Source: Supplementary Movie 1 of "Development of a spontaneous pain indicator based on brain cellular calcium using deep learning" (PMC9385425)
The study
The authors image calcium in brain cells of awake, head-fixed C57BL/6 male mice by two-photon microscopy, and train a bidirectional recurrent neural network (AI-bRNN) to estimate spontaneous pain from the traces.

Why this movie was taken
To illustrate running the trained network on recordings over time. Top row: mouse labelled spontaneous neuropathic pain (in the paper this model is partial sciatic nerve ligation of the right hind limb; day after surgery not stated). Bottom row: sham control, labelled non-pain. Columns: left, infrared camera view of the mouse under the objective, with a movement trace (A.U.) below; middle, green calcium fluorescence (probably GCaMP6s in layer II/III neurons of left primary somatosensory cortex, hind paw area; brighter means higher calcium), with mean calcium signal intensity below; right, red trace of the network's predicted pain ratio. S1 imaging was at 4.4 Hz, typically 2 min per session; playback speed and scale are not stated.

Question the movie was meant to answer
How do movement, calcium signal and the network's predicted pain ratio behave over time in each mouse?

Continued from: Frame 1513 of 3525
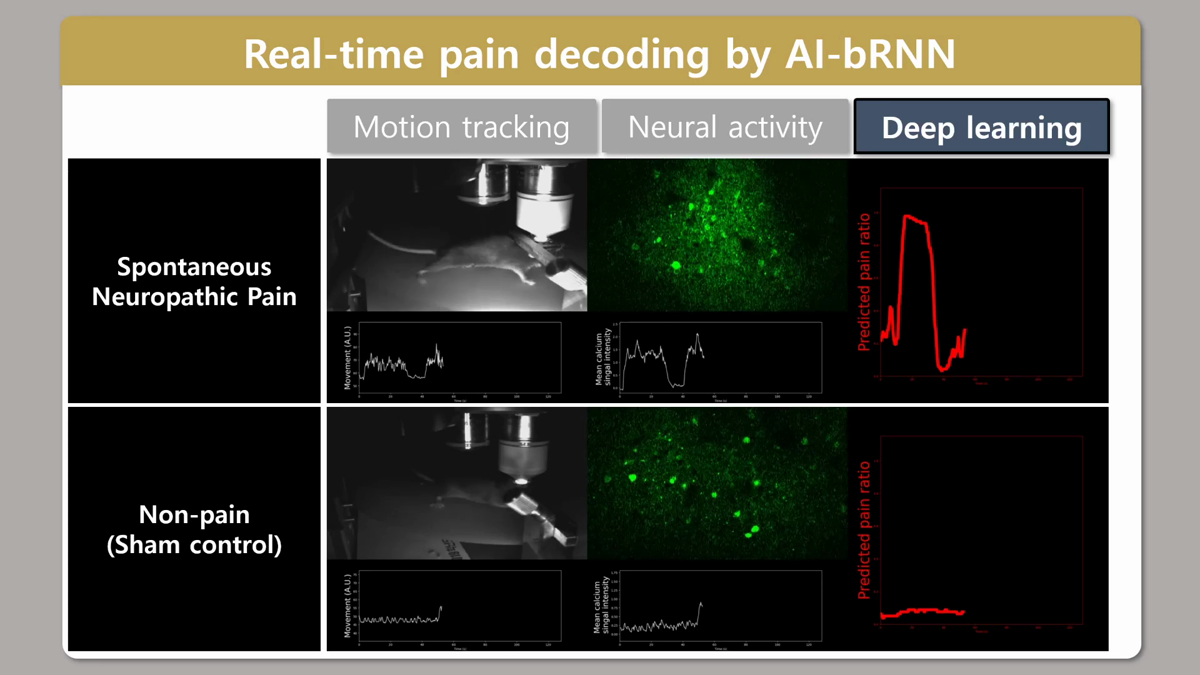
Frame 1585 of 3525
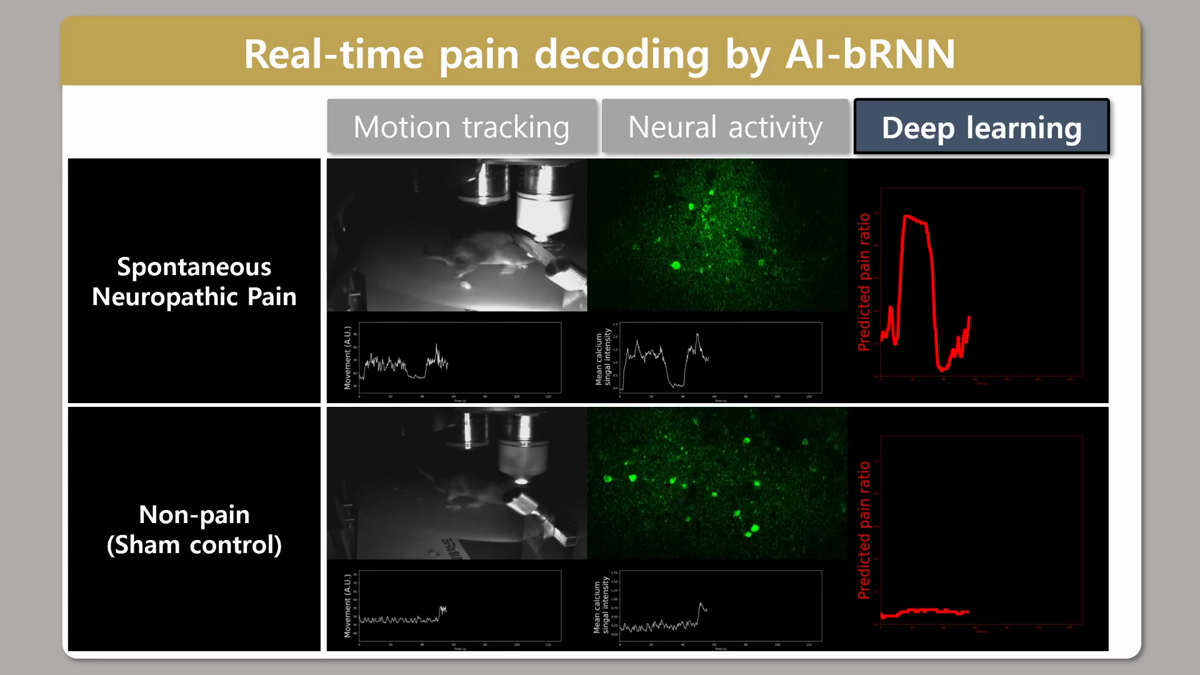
The sham mouse's S1 activity is easing even though the mouse keeps moving. Mean calcium falls from its peak of about 0.9 to about 0.65, still well above baseline, while movement holds at a raised level. The first surge may therefore have come from arousal or the start of movement more than from steady paw feedback. One soma near the edge of the field, bright earlier and since faded, becomes bright again abruptly and stays so while its neighbours keep their positions. It has probably begun firing, although a small change in depth could also reveal it. The score stays near 0.1, so several seconds of movement-linked activity have not raised it. The test is still incomplete, because the injured mouse's large score increase also came late.

In the injured mouse, the neuropil and several clustered somata dim further as the mouse steps and gathers its body, probably because shared input is easing, though a focal shift could contribute. Mean calcium nevertheless levels off at about 1.1 instead of collapsing. The score climbs to about 0.35 after the surge, again lagging behind the activity.

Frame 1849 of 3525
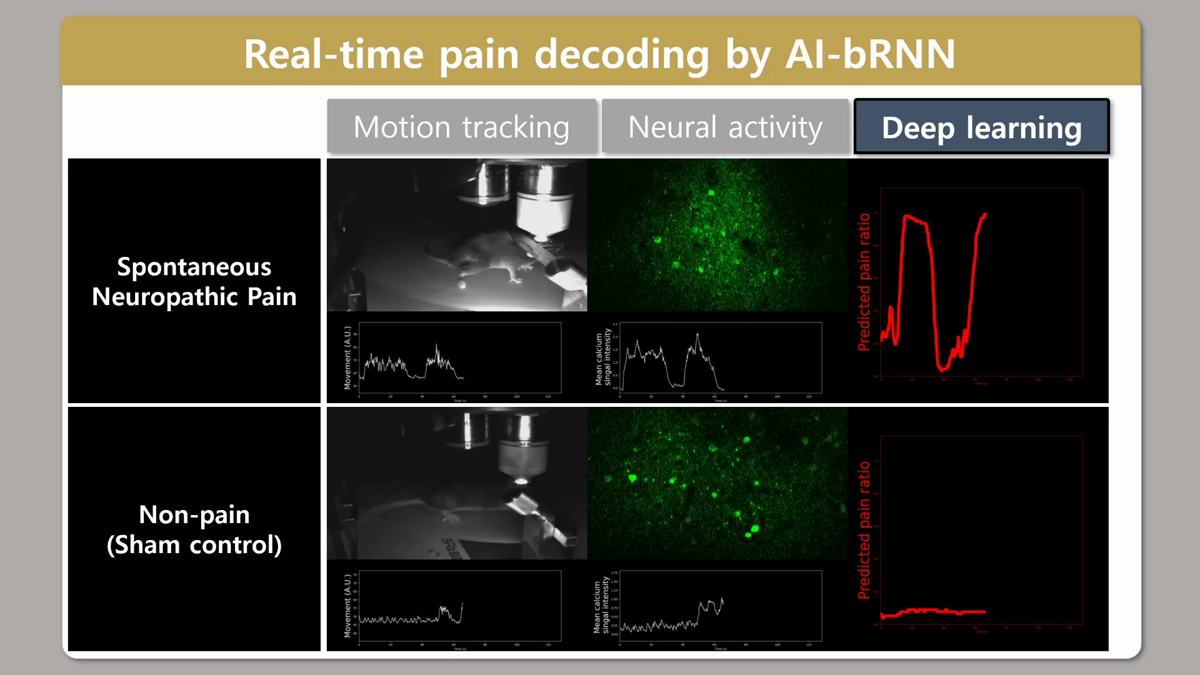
Layer II/III neurons in the injured mouse are ending their second active episode, according to mean calcium, which falls from about 1.1 to near zero over roughly ten seconds. Movement also drops to near its starting level, so a shared arousal, motor or pain-related drive has probably faded. The image only partly agrees: neuropil and most somata reach their quiet level early, well before the trace, and the neuropil turns up again at the very end. A focal shift or poor alignment between image and trace could explain this, so the imaged cells are not clear evidence of silence.

The pain score climbs from about 0.35 to nearly 1.0 while calcium falls, fastest early and then levelling off. High score and high calcium barely overlap this time, so the score probably reflects the preceding seconds, and does not show that pain peaks as S1 quiets.

In the sham mouse, movement returns to baseline and calcium follows within a couple of seconds, from about 0.9 to about 0.55. It then recovers to about 0.9 to 1.0, starting a second or two before movement picks up again. Its S1 activity therefore tracks these bouts loosely, and stays above its starting level between them, while the score stays near 0.1.

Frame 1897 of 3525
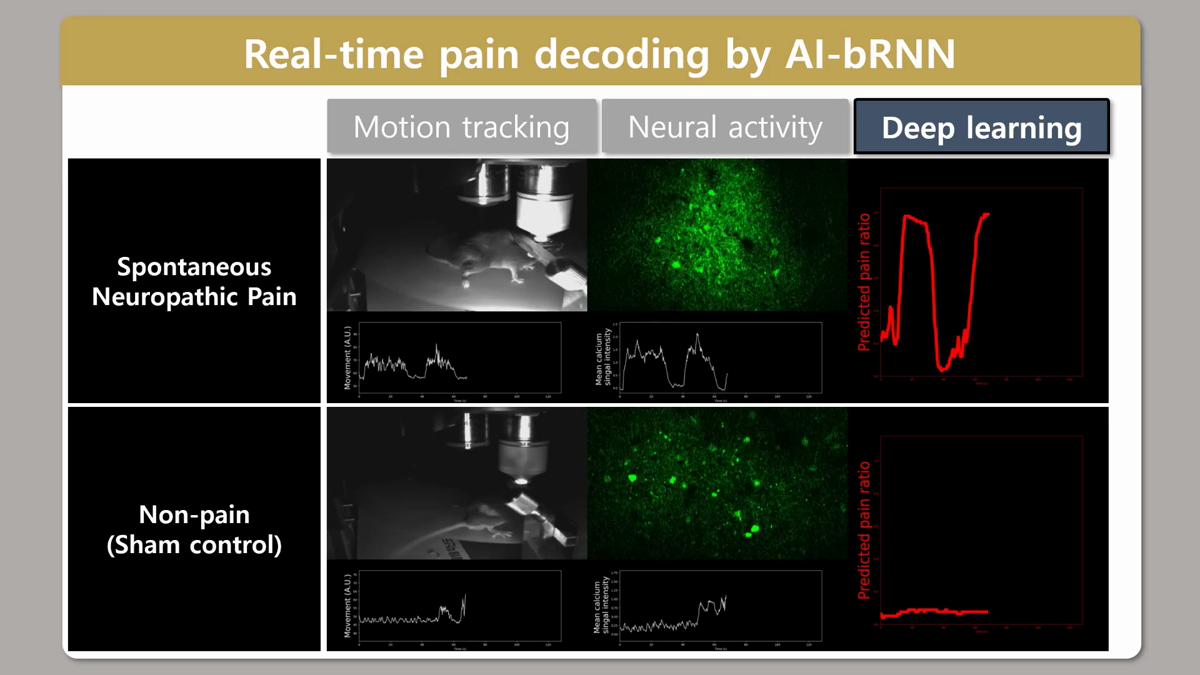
Layer II/III neurons in the injured mouse are becoming active again after only a brief quiet period, once more while the animal holds still. Mean calcium turns up from near zero to about 0.6 within roughly two seconds. The neuropil and a central cluster of somata brighten while the vessel gap stays in place, so a large focal shift is unlikely. The mouse keeps its posture and movement stays near baseline, so this rise, like the earlier ones, does not need overt movement to start it. Here trace and image agree on that order. Ectopic afferent input, arousal or internal cortical drive could supply it. The neuropil brightening that seemed to contradict the trace in my last note was probably the beginning of this rise. The score stays near 1.0, so it was already high before the new activity.

The sham mouse does the opposite: it lifts and swings its tail and repositions its body, and movement jumps above its earlier bout. Calcium reaches about 1.1, broken by a drop lasting under a second that is too fast for the indicator and probably reflects brain motion. The score remains near 0.1. This second, stronger bout extends the test of movement without a high score.

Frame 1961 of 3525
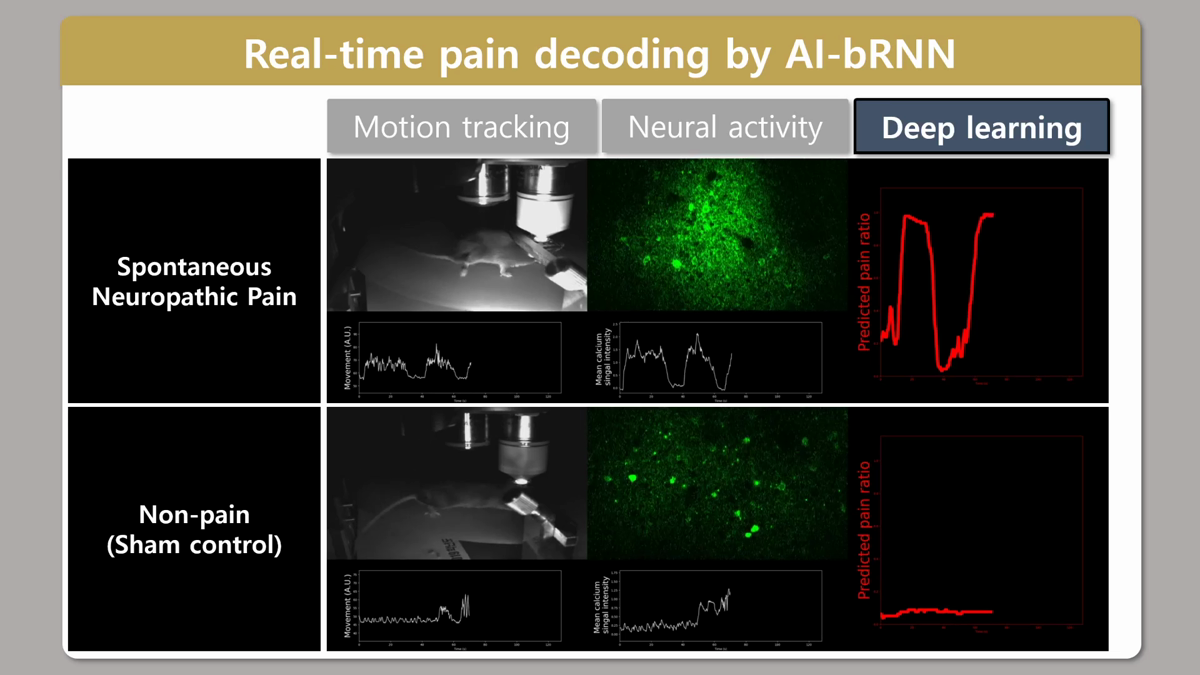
Layer II/III neurons in the injured mouse have gone into a third active episode, and again overt movement follows the cortical rise. Mean calcium doubles from about 0.6 to about 1.2 within two to three seconds. The neuropil brightens, and ring-shaped somata emerge beside the brightest cell while the vessel gap stays visible, so shared input has probably strengthened, though a small focal change may help reveal the rings.

The mouse begins stepping and stretching its limbs, and its movement trace climbs only after calcium is well under way, more than a second behind its start. Paw feedback can therefore add to this episode but is less likely to have started it; arousal, movement preparation or ectopic afferent firing fit better, if the traces are well aligned. The score stays near 1.0.

The sham mouse keeps stretching and shifting its body. Its calcium reaches nearly 1.3, its highest yet, after another very brief drop that probably comes from brain motion, then slips slightly. The score stays near 0.1, even though calcium now matches the injured mouse's level, so the network is not separating them by momentary mean calcium.

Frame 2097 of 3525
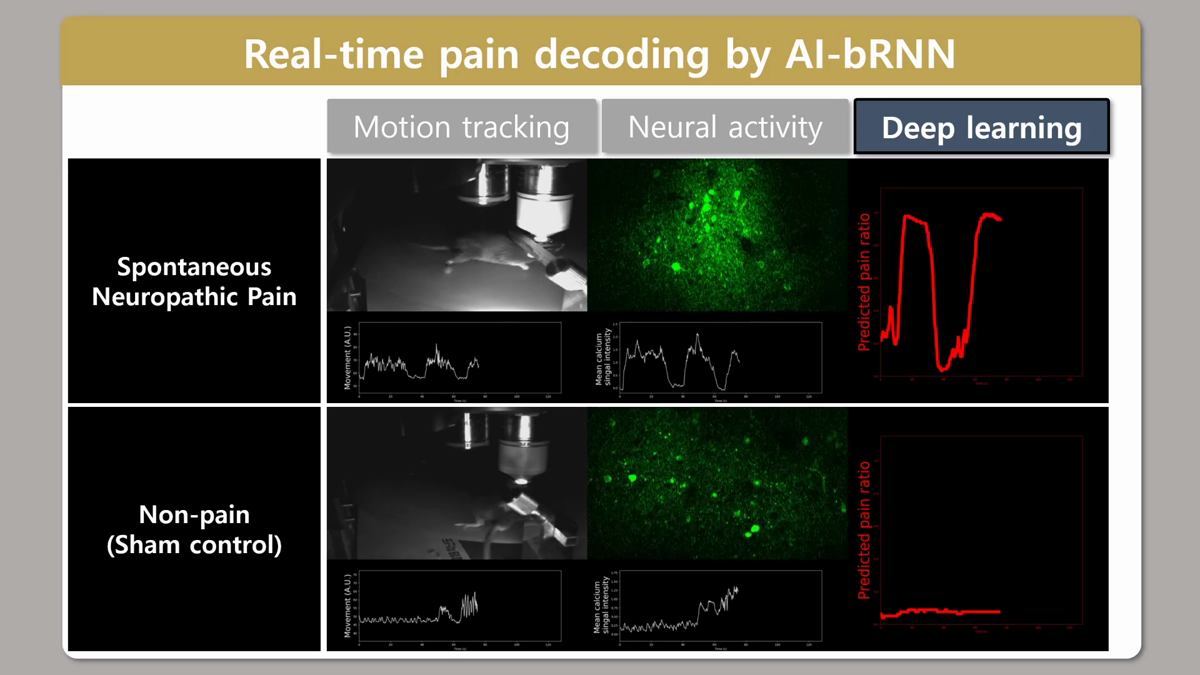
Layer II/III neurons in the injured mouse have settled into their third active state. Mean calcium levels off near 1.4, then slips to about 1.1. The neuropil dims late while a central cluster of somata stays bright and the vessel gap stays in view, so shared input has probably eased while some neurons keep firing. The mouse goes on stepping with movement raised, so paw feedback may now help sustain the activity. The score stays just below 1.0.

The sham mouse keeps twisting its body and swinging its tail. Its calcium dips, then climbs to about 1.3, a new high, as its neuropil brightens slightly. Movement feedback and arousal probably drive this. Its S1 has now been active for about 25 seconds on the trace, longer than the delay before either score jump in the injured mouse, yet the score stays near 0.1. Slow network response therefore no longer explains the low score; the pattern of activity probably matters, though differences in labelling or signal scaling between the animals could contribute.

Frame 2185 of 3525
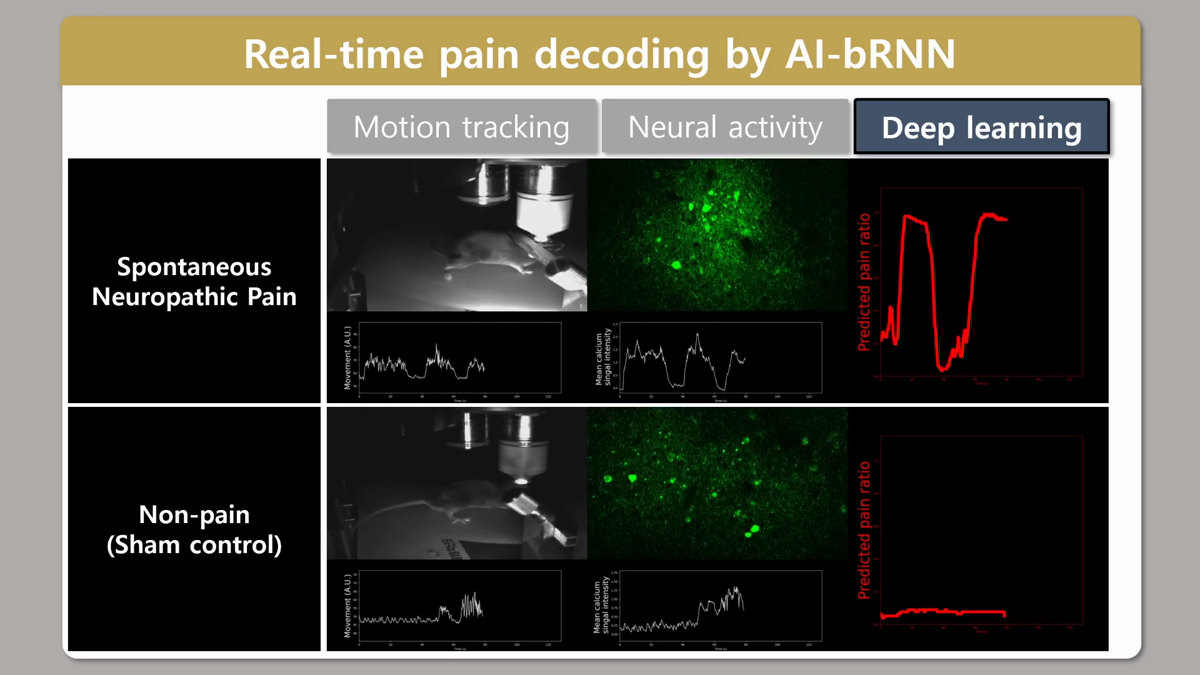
The sham mouse's movement-linked S1 activity is fading. The mouse stops its vigorous twisting and settles with its body and tail extended, and its movement trace drops most of the way to baseline. Mean calcium falls with it, from about 1.3 to about 0.7 within a few seconds. Paw feedback, motor signals and arousal have probably declined together, although calcium is still well above its starting level. A ring-shaped soma appears among the central cells despite the falling mean, so it may be firing independently, or a small change in depth may have revealed it. The score stays near or below 0.1 as activity turns down, with no delayed jump so far like the one in the injured mouse.

Layer II/III neurons in the injured mouse hold their third active state by the trace. Mean calcium wavers near 1.0 to 1.2 while the neuropil dims steadily, and the same central somata stay bright beside the persistent vessel gap as the mouse keeps stepping and then gathers its body. Shared drive may therefore be easing while some neurons keep firing, and the score slips only marginally below 1.0.

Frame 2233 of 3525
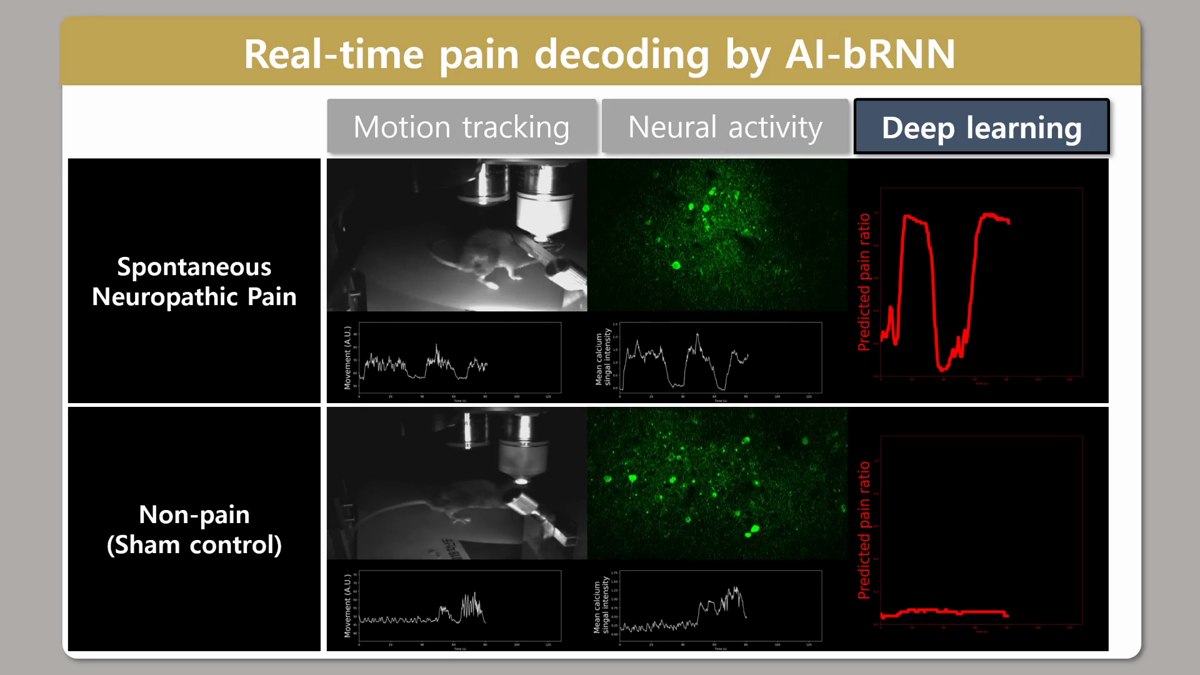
The sham mouse's S1 goes on winding down now that the animal rests. Its mean calcium falls from about 0.7 to about 0.45 within roughly two seconds, while its posture holds and movement stays near baseline. Calcium has now followed movement down after both bouts, which strengthens the case that paw feedback, motor signals and arousal drove this activity. A drop this fast is close to the indicator's own clearance, so firing probably fell sharply. The imaged field does not dim to match, so imperfect agreement between image and trace limits what individual cells can show. The score stays at or below 0.1, still with no delayed jump.

The injured mouse alternately stretches and gathers its limbs, with movement still raised. Mean calcium holds near 1.2, although the neuropil dims and several somata in the central cluster fade. The vessel gap stays put, so a few neurons may be quieting, but a small depth change during stepping could also hide them. The score remains just below 1.0.

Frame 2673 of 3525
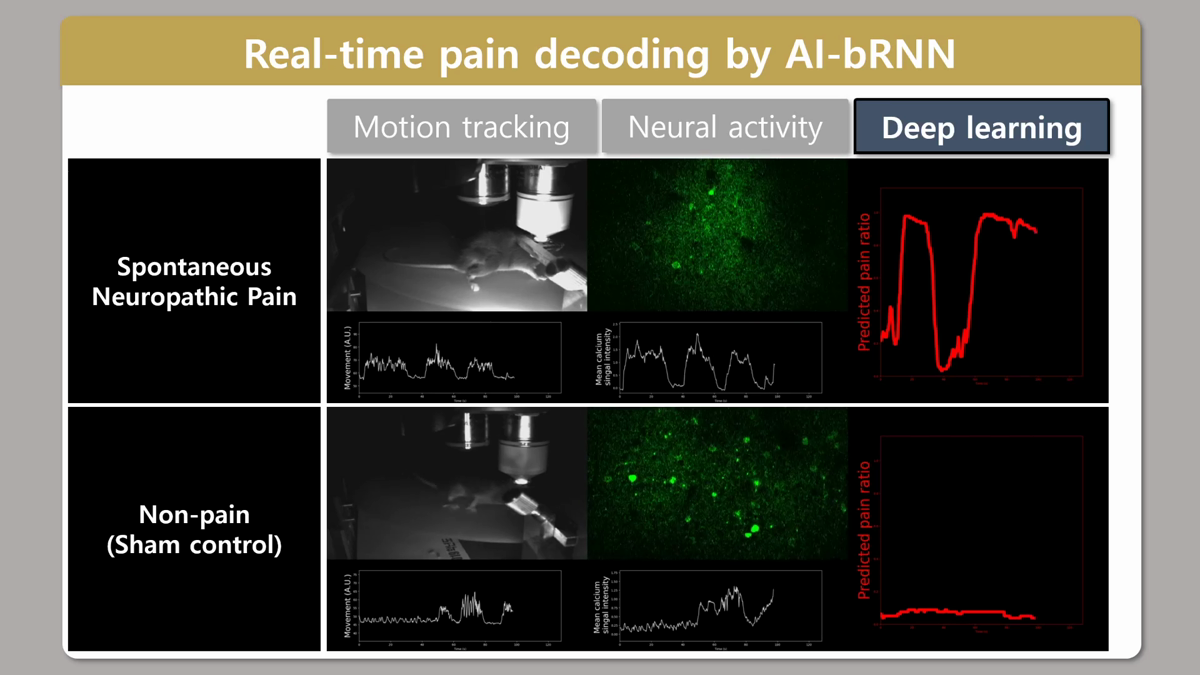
Layer II/III neurons in the injured mouse end their third active episode, go quiet for roughly ten seconds, then begin another rise. Mean calcium falls from about 1.2 to near zero as the central cluster fades, makes a small false start to about 0.4, then jumps to about 0.9. The vessel gap stays in view, so cluster dimming is probably real, but the field does not brighten with the final jump. Movement drops and stays near baseline as the mouse holds its posture, apart from one small movement about a second after the false start. This rise, like the earlier ones, begins without overt movement, leaving ectopic afferent, arousal, movement preparation or internal cortical drive as possible causes.

The sham cortex quiets to about 0.25, then recovers to 1.2–1.3, and its rise precedes a new movement bout by about five seconds. A cortical rise before movement is therefore not specific to injury, and probably reflects arousal or movement preparation. The sham field is brightest around the low point of its trace, so the two agree poorly.

The injured mouse's score only dips to about 0.85, recovers, then slips to about 0.9, whereas similar quiet earlier preceded its collapse. A fixed lag therefore no longer explains it. Sham remains at or below 0.1.

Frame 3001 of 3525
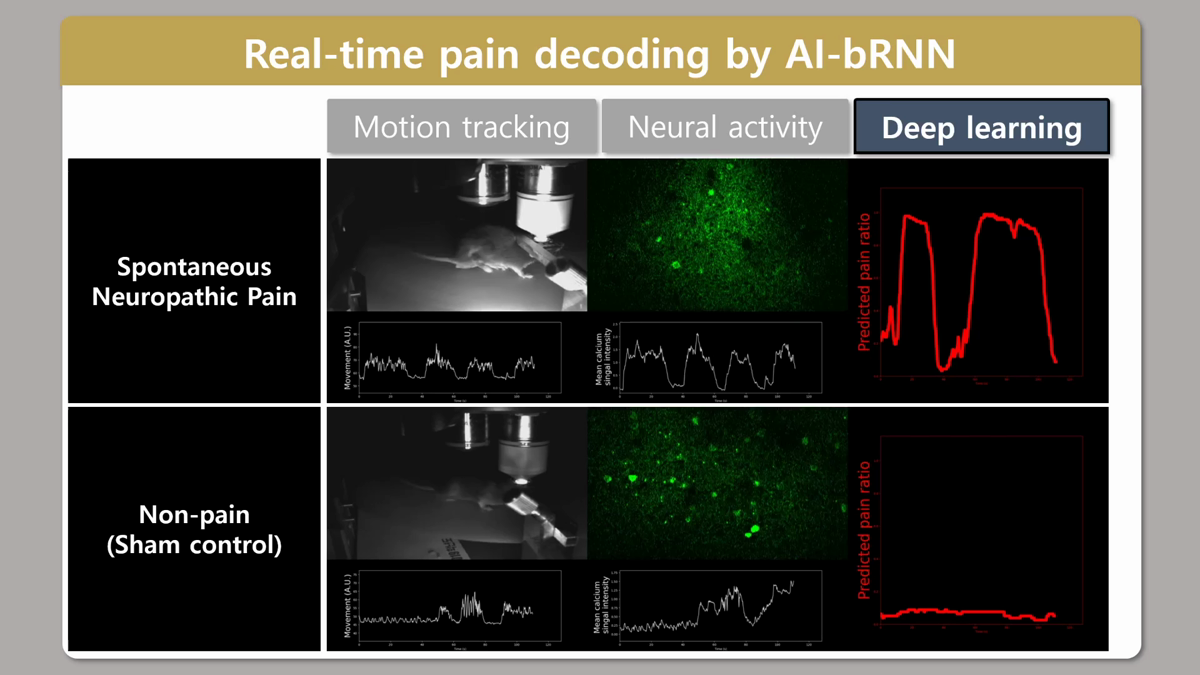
Layer II/III neurons in the injured mouse have entered a fourth active episode by the trace, and the animal again becomes mobile after the cortical rise. Mean calcium climbs to about 1.7, then falls late to about 0.8; the movement trace leaves baseline once calcium is well up, so paw feedback probably sustains the activity more than it started it. The imaged field does not show this episode: its neuropil stays as dim as during the quiet before, so the trace here cannot be read as a field-wide brightening. A lower ring-shaped soma comes and goes; small depth shifts during stepping could explain that, although its own activity could too.

The pain score now does the opposite of the cortex, falling steeply from about 0.9 and then more slowly to about 0.1 while calcium and movement are high. It may have registered the earlier quiet period, but about 20 seconds after calcium fell, against about four seconds the first time. My last note was right to reject a fixed lag, but a variable delay remains plausible.

The sham mouse stays active and its calcium edges to a slight new high near 1.5, yet its score stays at or below 0.1. The two animals now score alike, so the output does not label injury itself.

